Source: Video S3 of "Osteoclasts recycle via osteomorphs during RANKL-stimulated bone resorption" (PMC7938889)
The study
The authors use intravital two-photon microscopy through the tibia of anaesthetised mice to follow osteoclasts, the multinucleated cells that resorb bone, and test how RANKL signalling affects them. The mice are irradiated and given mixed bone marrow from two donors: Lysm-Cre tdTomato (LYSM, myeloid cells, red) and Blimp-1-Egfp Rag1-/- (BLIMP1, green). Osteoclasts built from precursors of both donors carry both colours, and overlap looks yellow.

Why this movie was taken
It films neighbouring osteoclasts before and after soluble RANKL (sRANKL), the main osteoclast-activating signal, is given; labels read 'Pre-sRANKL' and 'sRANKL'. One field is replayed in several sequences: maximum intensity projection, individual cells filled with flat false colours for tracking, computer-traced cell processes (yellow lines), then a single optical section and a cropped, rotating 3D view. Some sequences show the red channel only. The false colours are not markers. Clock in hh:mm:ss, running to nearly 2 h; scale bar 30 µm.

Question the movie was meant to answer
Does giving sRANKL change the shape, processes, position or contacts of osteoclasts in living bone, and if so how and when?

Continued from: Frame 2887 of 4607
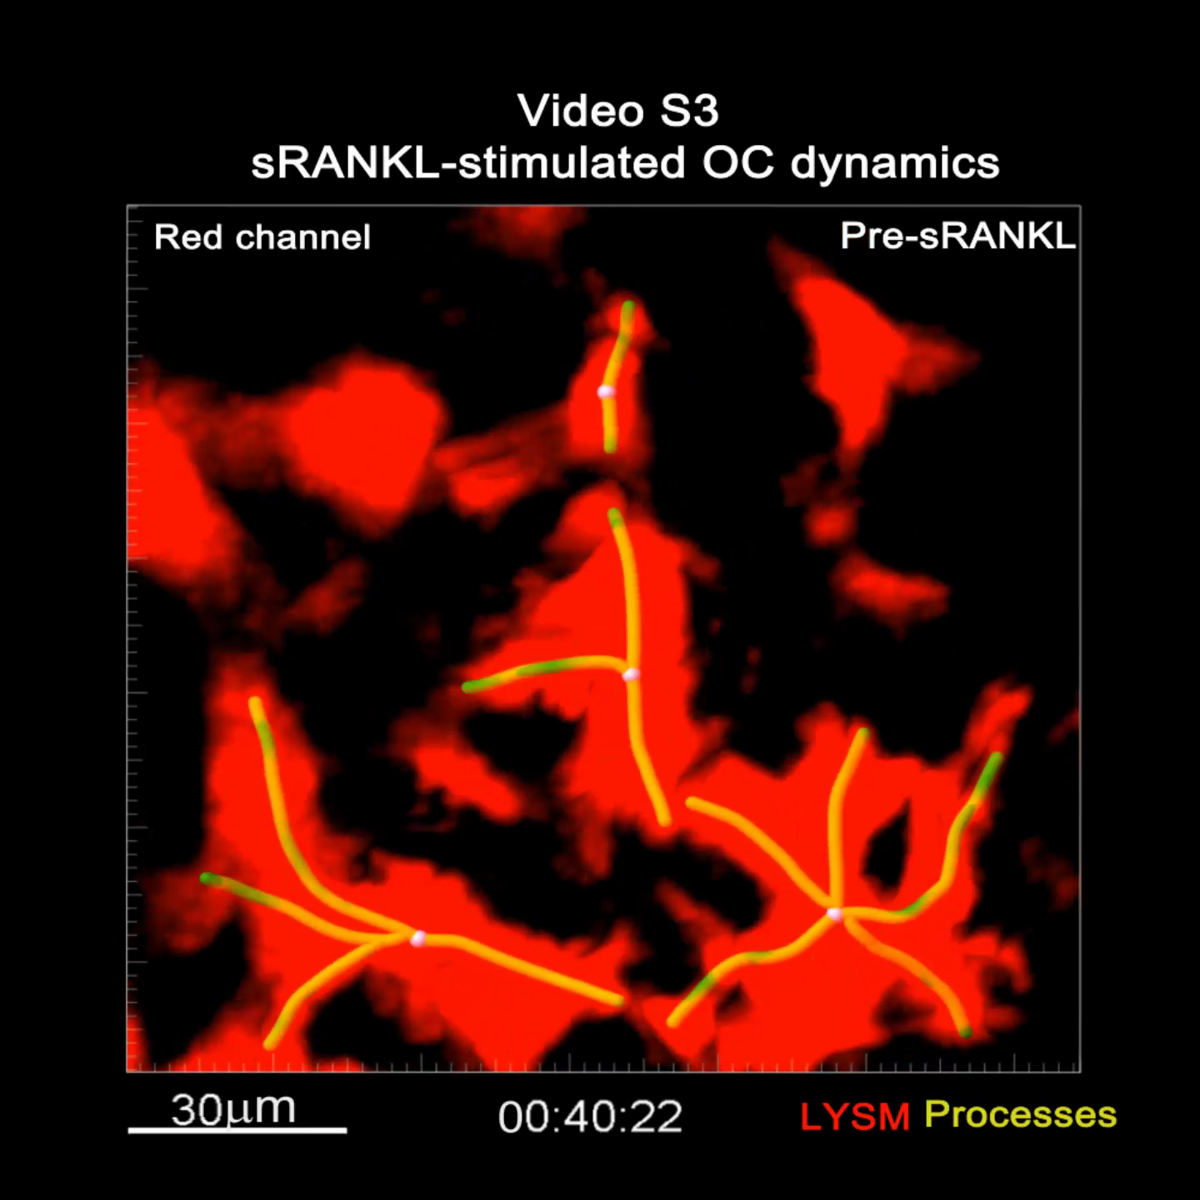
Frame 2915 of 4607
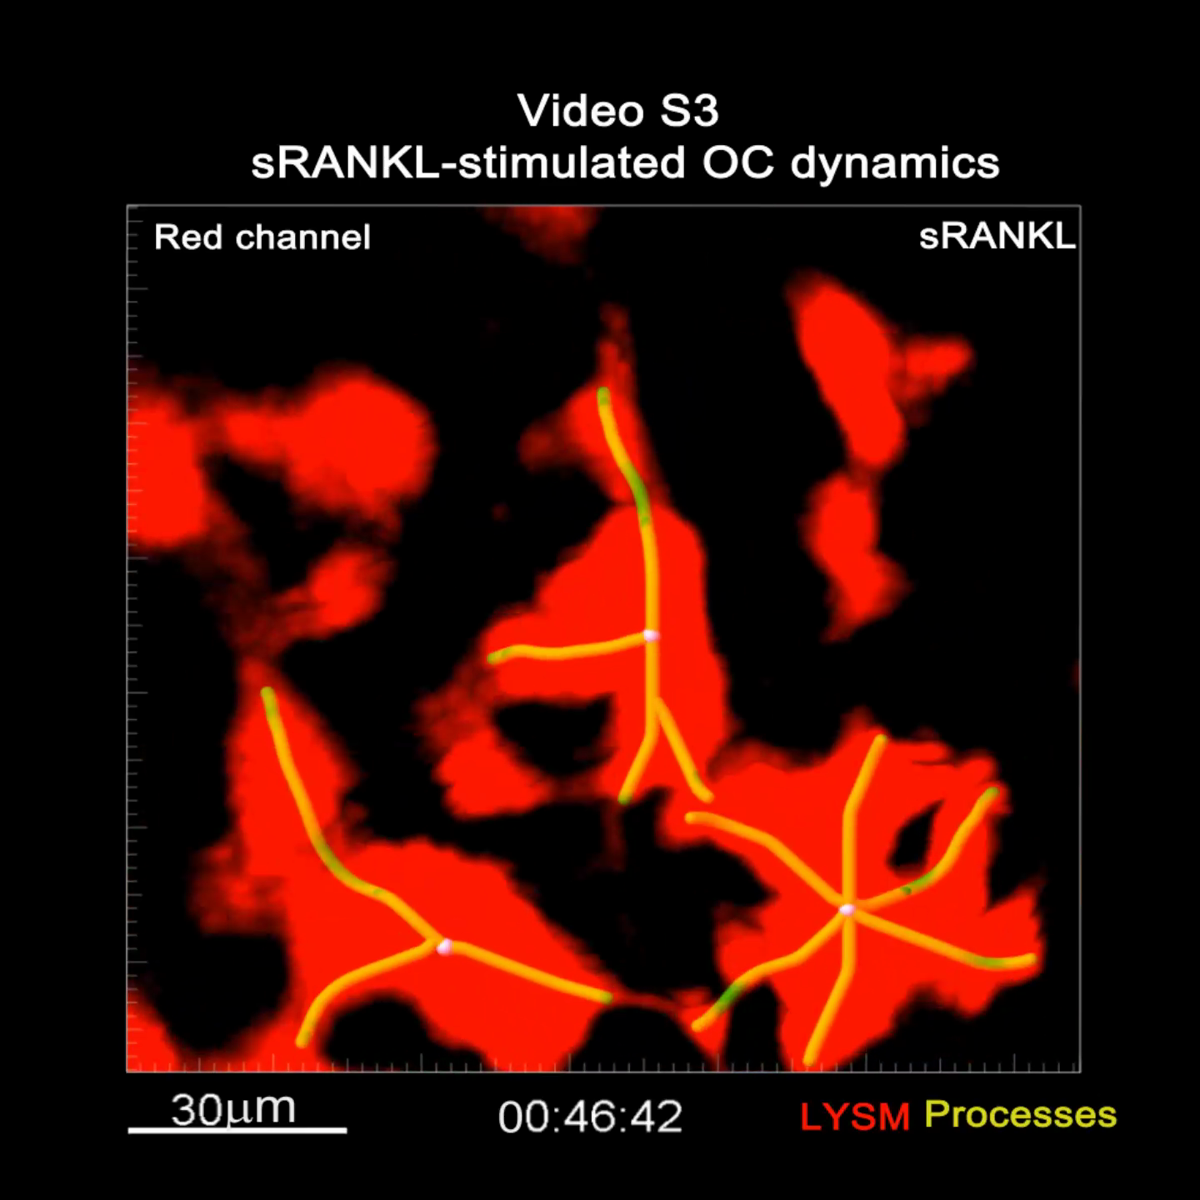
The elongated and compact osteoclasts are now traced as one four-ended tree, about five minutes into the sRANKL period. No gradual approach leads to this: the facing traced tips stay roughly 10 µm apart through 44:42, linked only by a dim LYSM-positive strand, and the gap is spanned by 46:42. That strand may be a bridge that thickened, but the change comes in the same step as a field-wide shift and new outlines in unconnected myeloid cells, so tissue movement or depth may account for much of its speed.

The right-hand osteoclast keeps its own six-ended tree, its tip only a few micrometres from the elongated cell's. The traces therefore support two joined cells with a third in close contact, although the fills join all three.

Total traced ends change only from 14 to 13. The joining cells lose their facing tips while a lower fork reappears; the left-hand cell has lost one arm and the right-hand cell gained one. The traces thus record no wholesale arm withdrawal in these minutes.

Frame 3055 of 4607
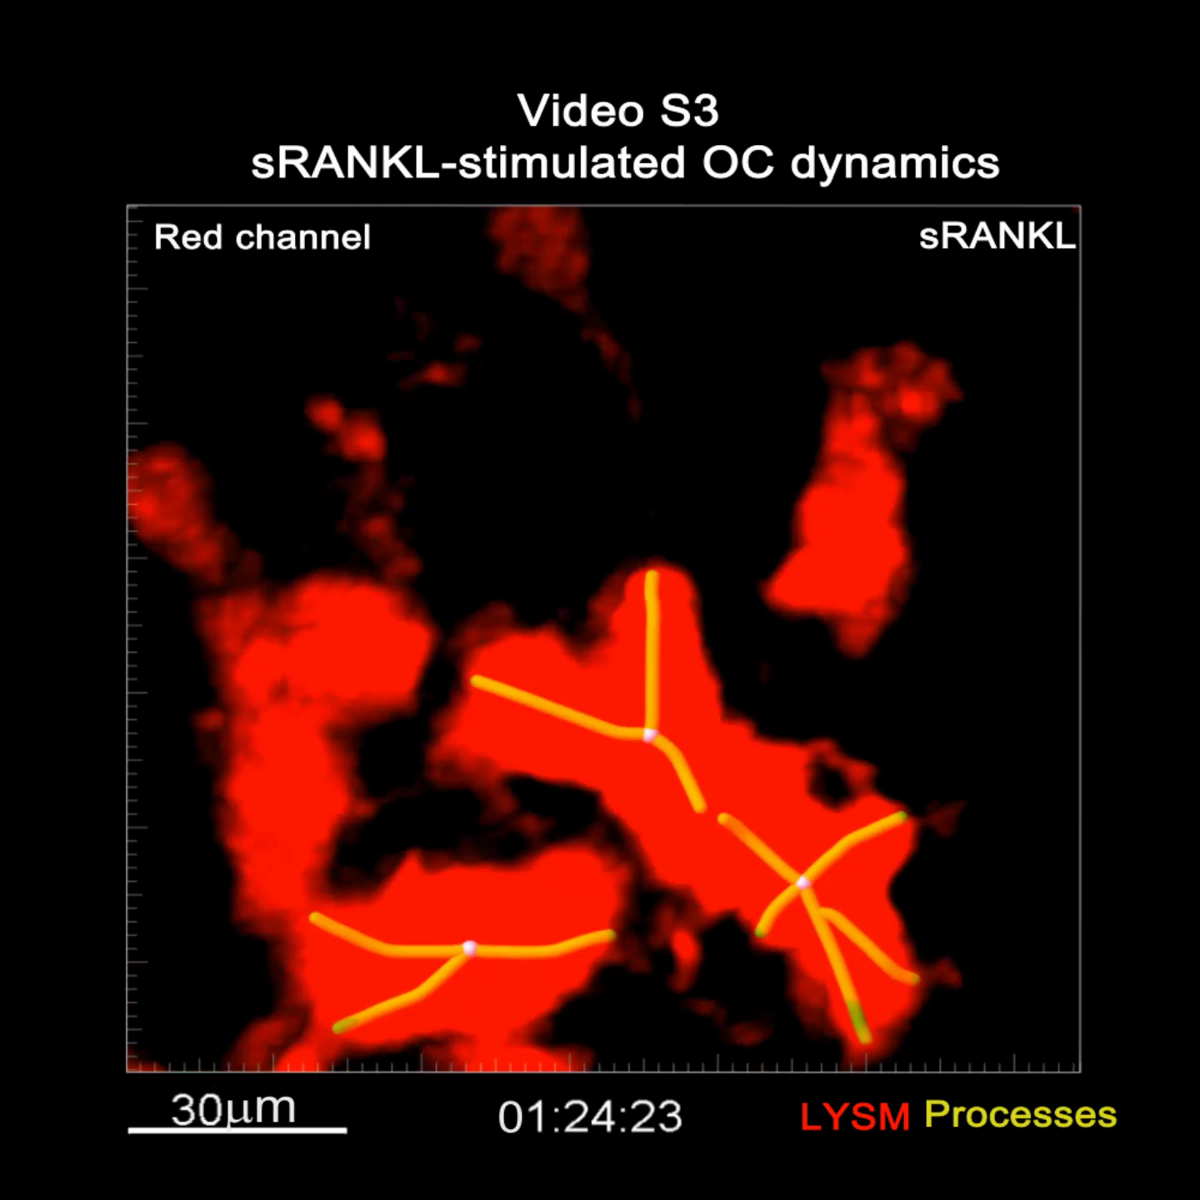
The joined osteoclasts now shorten and rearrange their arms while staying in contact with the right-hand cell. Traced ends hold at 13 past 1:05 and fall to 12 by about 1:10, when the elongated–compact pair loses its lower fork. The drop to 11, with the right-hand cell going from six ends to five, appears only at 1:24, in the step where the whole field changes. The gradual change is in arm length: the left-hand cell's upper arm shortens between 59 and 66 min, and the right-hand cell's upper-right arm shortens from about 26 to 19 µm by 1:22. Actin retraction is a likely cause.

The pair's remaining lower tip meets the right-hand cell's at 1:12 and LYSM signal broadens there, but the field shifts by about 3 µm in the same step. The authors still trace two trees at 1:24, although their fills marked one cell, so this junction may be intimate contact or fusion. The pair's upper traced arm shortens mainly between 1:05 and 1:18. By 1:24 its tip and branch point have shifted together, so much of that last jump is probably tissue movement or depth change.

The left-hand cell's upper arm was not necessarily all withdrawn: from 1:05 a LYSM-positive body persists beside the shorter trace, so that part may have split off or always been an overlapping neighbour.

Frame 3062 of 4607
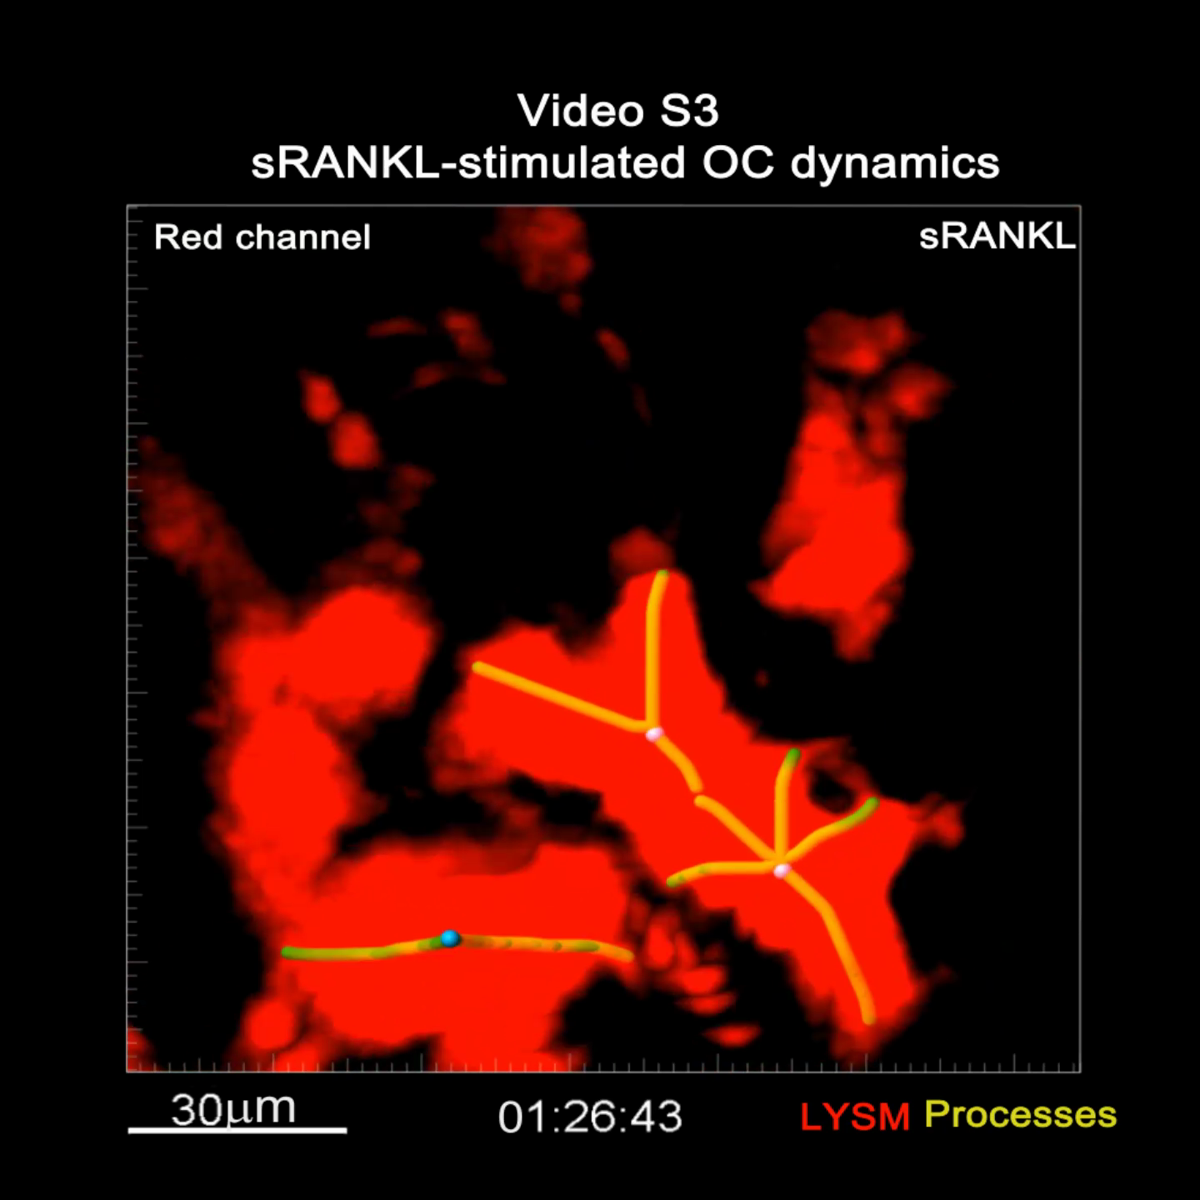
The osteoclasts keep shifting toward fewer, simpler arms, but most of this step re-routes arms within existing cytoplasm. In 140 seconds the traced ends fall from 11 to 10, because the left-hand cell becomes a two-ended spindle. The right-hand cell keeps five, losing one of its paired lower arms as its lower lobe recedes slightly, and gaining one beside its small loop. Its arm facing the left-hand cell is traced about 6 µm longer, yet LYSM signal already filled that path, so this is not clear outgrowth.

The facing tips of the left- and right-hand cells are now about 12 µm apart instead of 20, with more LYSM-positive fragments between them. These could be fine processes preparing the later contact, or parts newly in view, since unconnected myeloid cells change outline too. The pair's tip nearly meets the right-hand cell's, yet both remain separately traced.

A dim LYSM-positive piece appears above the pair's upper tip, supporting depth change as part of the taper's apparent loss.

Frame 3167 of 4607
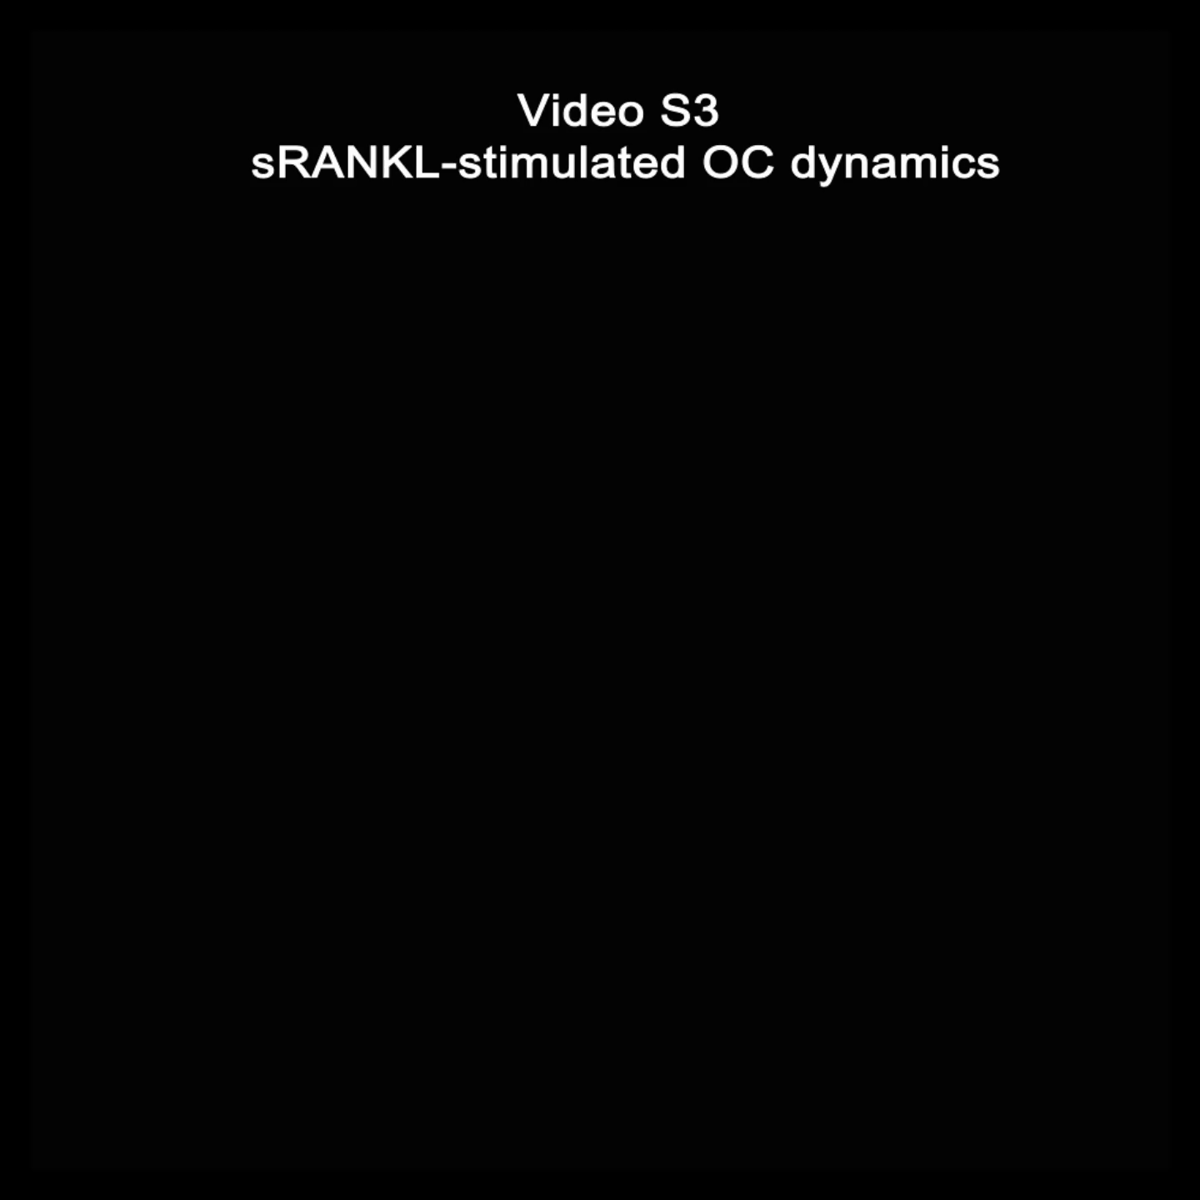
The left-hand branched osteoclast meets the right-hand cell mainly along its body edge, rather than by extending a long arm. LYSM-positive fragments occupy the gap at 1:35–1:39, the cell's upper shoulder closes to a seam by 1:43, and a broad bridge is present at 1:49. The facing traced tips are still roughly 12 µm apart, with no steady convergence. A low, actin-driven advance along bone probably widens the contact, and some fragments may be its thin leading processes.

Arm loss has largely levelled off: apart from a brief extra fork at 1:30, the traces keep ten ends, so this contact does not require another wave of retraction. The separate cell also thins and keeps a strand near the joined pair's upper tip from 1:35 onward.

The authors trace three separate trees through 1:49, so my earlier three- and four-cell joins, based on shared fills, are better called extensive contact with possible fusion. The traced sequence then ends; the blank frame adds no biology.

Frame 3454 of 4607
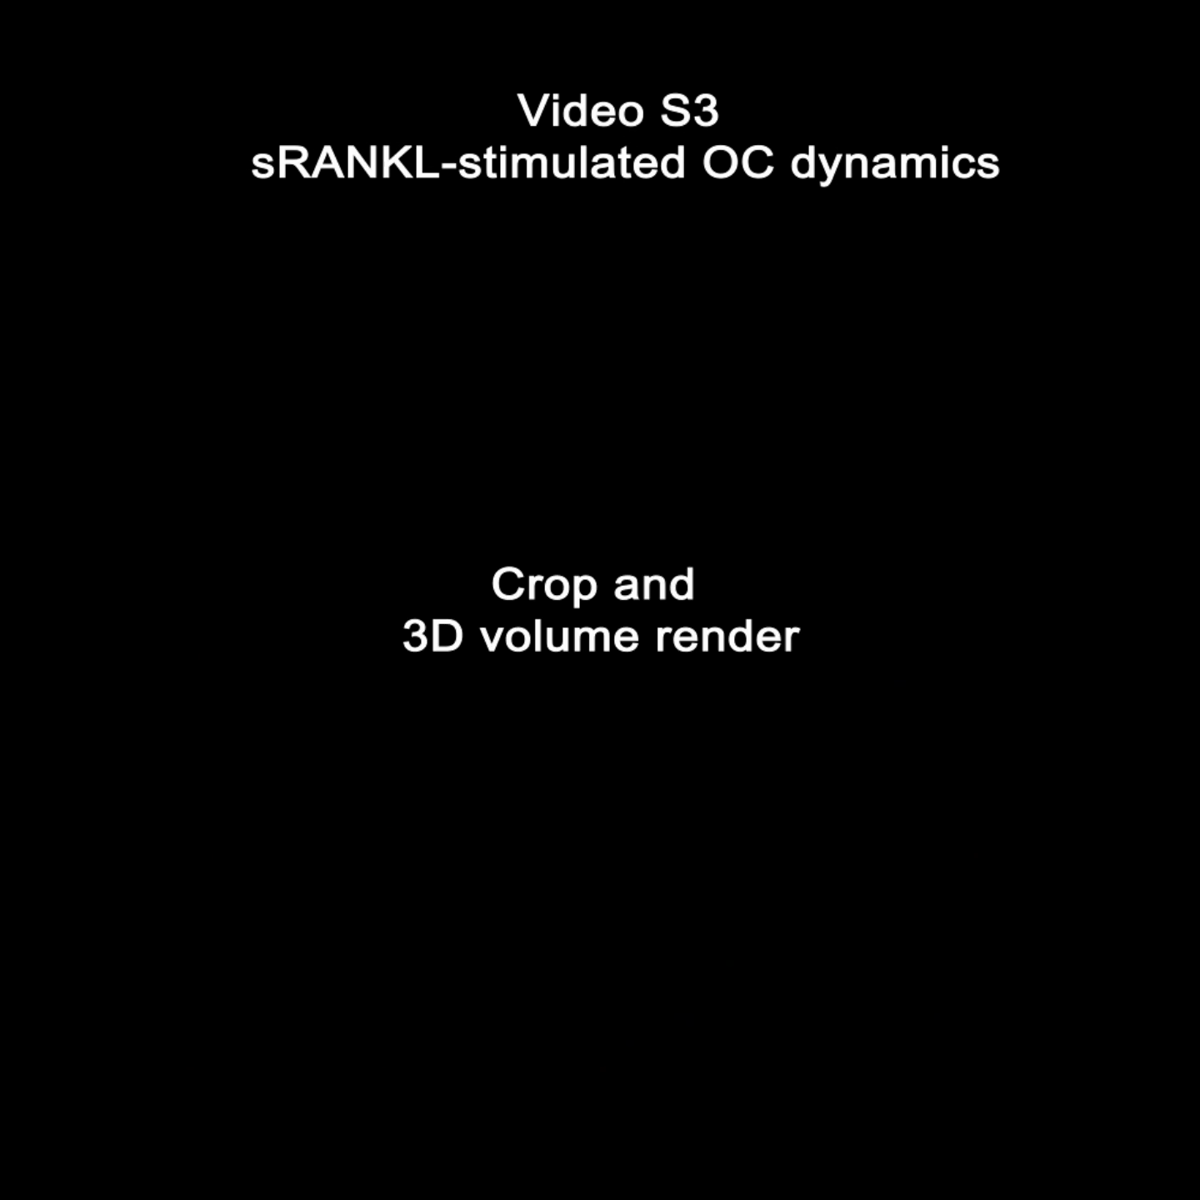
At nearly two hours, the joined osteoclasts form a chain of three LYSM-positive bodies, each with its own BLIMP1-positive core. Because the two reporters come from different donors, each body probably already contains contributions from both, as expected from fusion of precursors. Neighbouring myeloid cells to the left show LYSM without detectable BLIMP1, so the overlap is not general bleed-through. Uptake of another cell's material could also give double labelling, and the moment of mixing was not filmed here.

In this single section, junctions about 6–7 µm wide link the bodies, making overlap in depth a weaker explanation for their contact. The three bodies fit the three traced trees. BLIMP1 stays in separate patches and is not detected across either junction, so shared cytoplasm is still unproven. Cell thickness and display threshold could produce the same pattern, so this does not rule out fusion either.

With one time point, this view cannot show whether sRANKL caused the joining.

